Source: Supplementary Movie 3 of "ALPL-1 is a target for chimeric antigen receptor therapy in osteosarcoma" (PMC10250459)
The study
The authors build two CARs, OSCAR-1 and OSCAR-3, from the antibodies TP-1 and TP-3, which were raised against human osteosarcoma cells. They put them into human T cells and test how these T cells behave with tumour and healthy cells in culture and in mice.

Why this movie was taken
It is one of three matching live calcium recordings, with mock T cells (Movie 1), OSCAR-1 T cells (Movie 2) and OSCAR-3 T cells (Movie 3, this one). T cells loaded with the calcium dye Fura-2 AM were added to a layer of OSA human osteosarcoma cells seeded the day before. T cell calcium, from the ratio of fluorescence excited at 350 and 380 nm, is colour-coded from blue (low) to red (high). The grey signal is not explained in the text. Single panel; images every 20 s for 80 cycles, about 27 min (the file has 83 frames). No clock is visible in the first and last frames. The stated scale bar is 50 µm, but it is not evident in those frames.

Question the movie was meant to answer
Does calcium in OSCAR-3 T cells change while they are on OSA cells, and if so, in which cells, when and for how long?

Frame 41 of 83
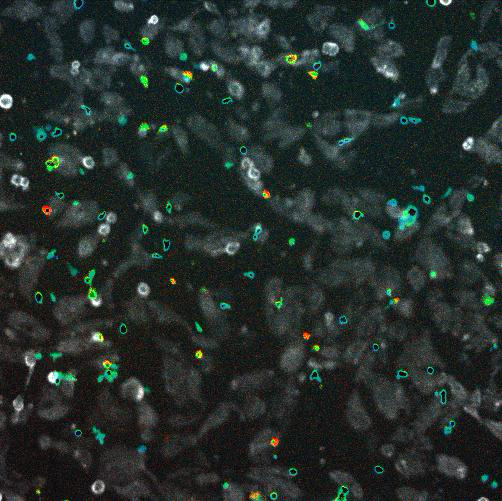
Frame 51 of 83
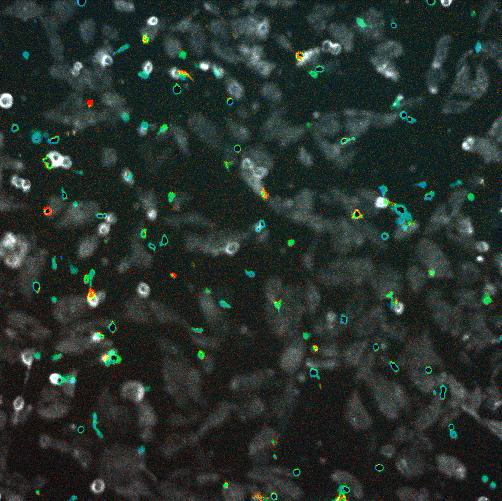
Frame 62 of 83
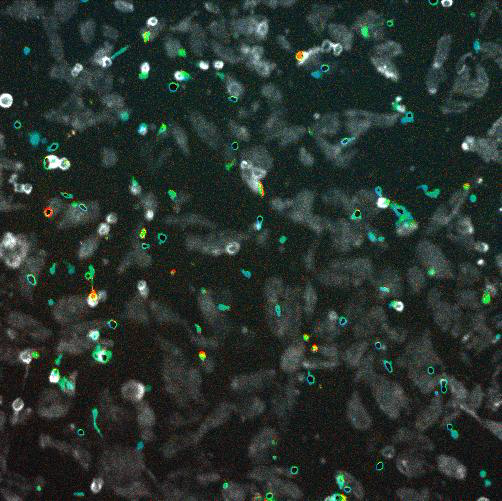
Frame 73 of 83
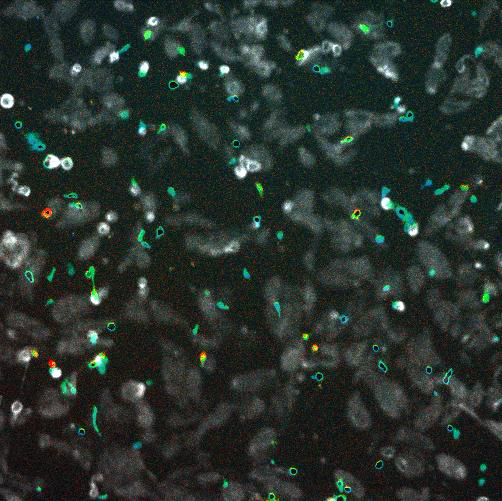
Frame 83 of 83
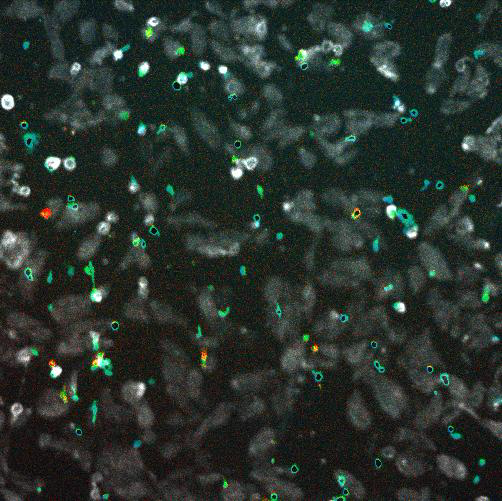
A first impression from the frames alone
T cells fire calcium signals on OSA cells that had already collapsed minutes earlier. The lower-left OSA cell is compact and bright by about frame 40, yet a T cell on it goes high only around frame 71, about 10 min later, and is still high at the end. On a second body condensed by about frame 50, the T cell at its tip is high at frame 68 but not at frames 66 or 71. If these tumour cells are dead or dying, they may still show antigen and keep engaging CARs, which could hold T cells on spent targets; ATP leaking from injured cells could also raise T cell calcium through P2X receptors. The notes stress calcium before collapse; this is the reverse order.

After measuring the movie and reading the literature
A few CAR T cells fire on collapsed targets
On 5 of 20 shrunken tumour cells with engineered T cells beside them, a T cell showed a strong calcium signal at least 5 minutes after the tumour cell became bright; in one case the T cell was a newcomer, but another newcomer touching such a body stayed quiet.

Can CAR T cells start calcium signals on a tumour cell that has already collapsed? What cannot be tested here comes first: there is no death dye, no antigen-negative or pre-killed target, no P2X block and no 3D view. The pixels give only the order of events.

The order is as the first reader wrote. At lower left an OSA cell rounds and brightens at frames 33-37. A T cell that had been low nearby reaches it at about frame 62-63, turns red at frame 70 and stays high to the end, about 11 min after collapse and 2 min after touch, while the T cell already attached stays low through frame 73. At the upper-middle body the T cell was resident and had flickered before collapse; its two-frame flash is a repeat spike.

These are a minority. Of 20 newly bright OSCAR-3 bodies with T cells beside them for long enough, 5 had a lasting red signal at least 5 min later; 15 did not. Of the 5, two look like continuing signals and one lies in a T cell crowd. Another newcomer, at (117,54), touches a collapsed body and stays quiet for about 8 min. At (390,209) one attached T cell also stays low. T cells near collapsed bodies fire as often as T cells elsewhere, so corpses neither attract nor silence firing.

The CAR matters in general: 16 of 38 bodies in OSCAR-1 and 7 of 82 in mock gave late red signal. For OSCAR-3 against mock the per-body difference is short of significance (p=0.055). The pooled onset rate near bodies is higher than in mock, but so is the rate away from them. The counts are automatic, some hits failed on viewing, and there is one movie per condition.

Antigen left on a shrunken cell is the simplest cause and is inferred. Background oscillation or a thin living neighbour could explain part of it. ATP is less likely, since the nearest T cell stayed quiet, but it was not blocked. Rounding without death remains possible; bright pixels also rise in mock.

The paper reports response size, duration and responder fraction only. The nearest known result is CTLs holding killed targets for hours with calcium persisting after death (PMC3923750). What is left as new is one CAR T newcomer starting on a collapsed target, with one quiet newcomer against it.

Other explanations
1. Ongoing or oscillating calcium in T cells whatever the state of the target, about 20%. For: rate near bodies equals rate elsewhere; the upper-middle T cell had flickered before collapse. Against: poor fit to the sustained lower-left response after a long low period.
2. Contact with another living cell, a hidden OSA edge or the resident T cell, about 15%. Ground under the future red cell is 34-36 grey levels at f40-54, against 25.6 for empty ground and 54.6 for flat OSA, so a thin neighbour is not ruled out.
3. ATP or other leakage through P2X receptors, about 10%. Against: the attached T cell stays low while the newcomer fires, a T cell touching another body stays low, and no clustering of onsets. Not blocked, so not excluded.
4. Display artefact: unlikely; added grey does not turn hue red, and the red cell lies beside the white body.
5. Bright bodies rounded but alive: open and compatible with all of these. Bright pixels also rise in mock (1001 at f7 to 4744 at f83), so brightness is not proof of death.

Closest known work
Nearest opened: PMC3923750. HIV-specific CTLs loaded with Fura-2 stay on killed targets (mean 3.0 h), with calcium persisting after target death and feeding cytokine secretion. Same: calcium in killer cells on dead targets, same dye. Differs: TCR rather than CAR, CD4 T cell targets in collagen, permeabilised targets marked, signal in the killer itself. Left as new: a CAR T newcomer starting to signal on an already collapsed target, n=1; not found in the passages read.
PMC8410835 (opened): several CTLs hit one tumour cell in series before death; onset after collapse not found in the passages read.
PMC12955994 (opened): sustained or oscillating CAR T calcium on tumour monolayers; timing against target death not found in the passages read.
PMC7614748 (abstract only): TCR shedding ends CTL signalling and permits disengagement.

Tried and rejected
Enrichment of onsets near collapsed bodies: none at 10, 14 or 18 px in either CAR movie (p 0.12-1.0). OSCAR-3 against mock per body: p=0.055. Newcomers always fire: refuted by (117,54). Automatic events at face value: rejected; OSCAR-1 (41,451) is an already red cell carried along, (402,298) is not on a collapsed body, at (404,216) touch precedes brightening. These flawed events are still inside the automatic counts. Mock events viewed (5) were not T cells on freshly collapsed bodies. Splice or repeated frames: none. A check gave only its picture, without the printed counts; the CAR counts were rerun in a check and the mock count in a check.

